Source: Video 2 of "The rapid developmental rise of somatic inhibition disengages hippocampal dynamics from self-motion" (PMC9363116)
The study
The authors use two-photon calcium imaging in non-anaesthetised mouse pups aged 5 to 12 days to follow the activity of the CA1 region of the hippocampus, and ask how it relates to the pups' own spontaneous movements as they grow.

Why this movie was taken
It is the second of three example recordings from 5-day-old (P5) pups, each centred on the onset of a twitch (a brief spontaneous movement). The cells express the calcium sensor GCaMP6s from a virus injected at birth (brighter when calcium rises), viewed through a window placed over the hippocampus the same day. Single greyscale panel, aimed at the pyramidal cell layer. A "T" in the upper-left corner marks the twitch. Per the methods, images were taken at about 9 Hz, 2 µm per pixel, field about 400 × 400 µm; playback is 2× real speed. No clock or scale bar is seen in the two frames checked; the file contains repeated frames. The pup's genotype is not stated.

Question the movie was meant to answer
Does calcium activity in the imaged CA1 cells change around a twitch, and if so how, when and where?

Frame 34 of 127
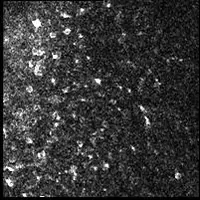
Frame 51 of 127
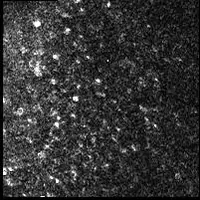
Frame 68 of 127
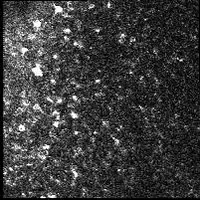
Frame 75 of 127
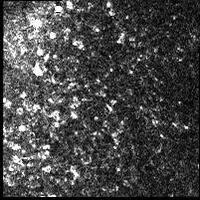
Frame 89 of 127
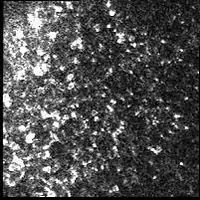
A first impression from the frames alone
The pre-twitch burst and the post-twitch response recruit largely different neurons. Seen: several clear rings of the first burst, such as the ring beside the dense cluster and the isolated soma on the sparse side, are not prominent after the twitch. Most bright post-twitch somata were dark in the first burst. The notes count about 39 and 91 sources, with about 10 shared. Inference: spontaneous and twitch-linked events could use separate input groups, depths or birthdate-defined subpopulations. Alternatively, cells that just fired may be refractory, or recruitment may be random.

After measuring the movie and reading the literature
Successive bursts share about as many neurons as chance
In a 5-day-old mouse hippocampus most cells seen in a small burst before a twitch (51 of 74) do not visibly rise again after it, but among 187 reference sites taken from another movie of the same field the overlap (16 of 35) is what independent recruitment would give (17.9 expected), so this one pair of events gives no evidence for two separate groups of neurons.

The tests that would settle this, many event pairs over a full recording and a z-stack, cannot be run here. What follows concerns one pair of events in one field.

In this 5-day-old pup CA1 shows a modest burst peaking near frames 36-40 and a broader response that begins around frame 59-60, as the twitch marker appears, and peaks near frame 92. In the raw images the two light mostly different cells: 23 of 74 first-burst sources rise again, and 10 of 187 post-twitch sources had risen before. The separation is softer than it looks. GCaMP6s is still fading when the second event starts; allowing for that, 35 of 74 return.

Does this mean separate recruitment? Shuffling within cells found in this movie says so strongly (10 shared against 21.3), but choosing cells because they were active creates that result. Assumed cell totals cannot decide. Video 1 proved to be the same field, aligned, and gives references not chosen by either event. Among 187 sites from its quiet frames, 16 of 35 first-burst sites join the post-twitch response, against 17.9 expected, with no decay correction at all. Among 206 Video 1 twitch cells, 8 of 27 join, against 11.8 expected (p = 0.08), or 12 against 12.4 once decay is removed. Even the two twitches overlap only a little above chance (59 against 54.8). In Video 3 the overlap is not below local chance.

Some measurements lean the other way. First-burst sources that did not return answer the Video 1 twitch in 19 of 51 cases, hardly more than shifted positions (16.2) and somewhat less than post-twitch sources (97 of 187, p = 0.08). The post-twitch map resembles the Video 1 twitch more than the first burst does. Landmarks dip at the peak, so a small axial shift is possible. And power is limited: a halving of recruitment would be caught 74% of the time, a quarter cut only 24%.

The best reading (inference) is two events of different size drawing nearly independently from a partly shared pool; cause, cell type, depth and birthdate are untested. The parts of the source paper examined show population responses, about 55% movement-associated cells at P5 and a small pre-twitch rise in one P5 pup, but no overlap between events. The nearest paper opened reports near-random burst recruitment in CA1 at P11, with more repeated patterns at P4. What remains new is a single P5 example, of low interest.

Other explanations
(1) Stable separate populations (inputs, depth, birthdate): about 7%. For: post-twitch map correlates better with the Video 1 twitch (0.280) than the first burst does (0.191), difference -0.086 [-0.164,-0.005], though the first burst is weaker and noisier; non-returning sources respond little above shifted positions. Against: overlap of first burst with the Video 1 twitch is at chance (22 vs 21.8), as is first burst with post-twitch response; the two twitches overlap only slightly above chance (59 vs 54.8 [49-61], p = 0.11), so even a fixed 'twitch group' is not detected. Birthdate, depth and inputs were not tested and cannot be from these movies. 
(2) Refractoriness of cells that just fired: about 13%. For: raw map correlation is lower with the following response than with the other twitch (difference 0.090 [0.028,0.158]); shuffle within this movie's active cells shows a deficit (10 vs 21.3). Against: that shuffle is biased by choosing active cells; difference becomes 0.002 [-0.06,0.068] with decay correction; no deficit on the quiet reference even raw. Weak refractoriness is not excluded. 
(3) Focus change at the twitch as main cause: about 5%. Forty little-changing landmarks stay visible (24.6 before, 23.7 at T, 17.0 at the peak, 20.5 late; shifted control about 0-1); first-burst cells start fading before T. The dip means a small axial shift is not excluded; no z-stack exists here. 
(4) Decay masking: contributes to whichever is true; added rises are still found in 74-84% of non-returning sources, so it does not hide most events alone.

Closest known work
Nearest: PMC9762703 (opened), two-photon CA1 imaging at P3-4, P10-12, P17-19. Same: network bursts recruit CA1 pyramidal cells in a near-random manner. Differs: that claim is made for P11; at P4 activity patterns were more similar and motifs more numerous (5.9 vs 2.5), which does not simply predict chance overlap at P5; the passages read do not split bursts by twitch. Left as new: only one P5 burst-twitch pair with overlap near chance. PMC7963484 (opened): developing visual cortex, event amplitude correlates with preceding activity; another area, amplitude and not cell identity. PMC7438055 (opened): transients during another's decay are a known difficulty. PMC11489827 (opened): neonatal CA1 synchrony under chemogenetic silencing; no overlap result in passages read. PMC8660020 (abstract only): CA1 diversity by birthdate; no test of this.

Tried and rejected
Shuffle within cells from this movie's own maximum projection gave a striking deficit (4 vs 13.1 at the top threshold, 10 vs 21.3); rejected because selecting active cells makes events look exclusive. A reference from the movie's other frames also gave lower post-twitch recruitment for burst cells (22-29% vs 36-52%); it measured against the decaying pre-twitch level, and the gap shrank (39-47% vs 42-56%) against the first baseline. Hypergeometric test with assumed totals swings from p < 0.001 (N = 316) to about 0.14 (N = 500), so it cannot decide. Shifted positions as null land partly off cells. Comparing Video 1 and 2 ends gave no time order. Not run: cell-type registration to Fig 3A, z-stack check, many event pairs over a full recording (data not available).

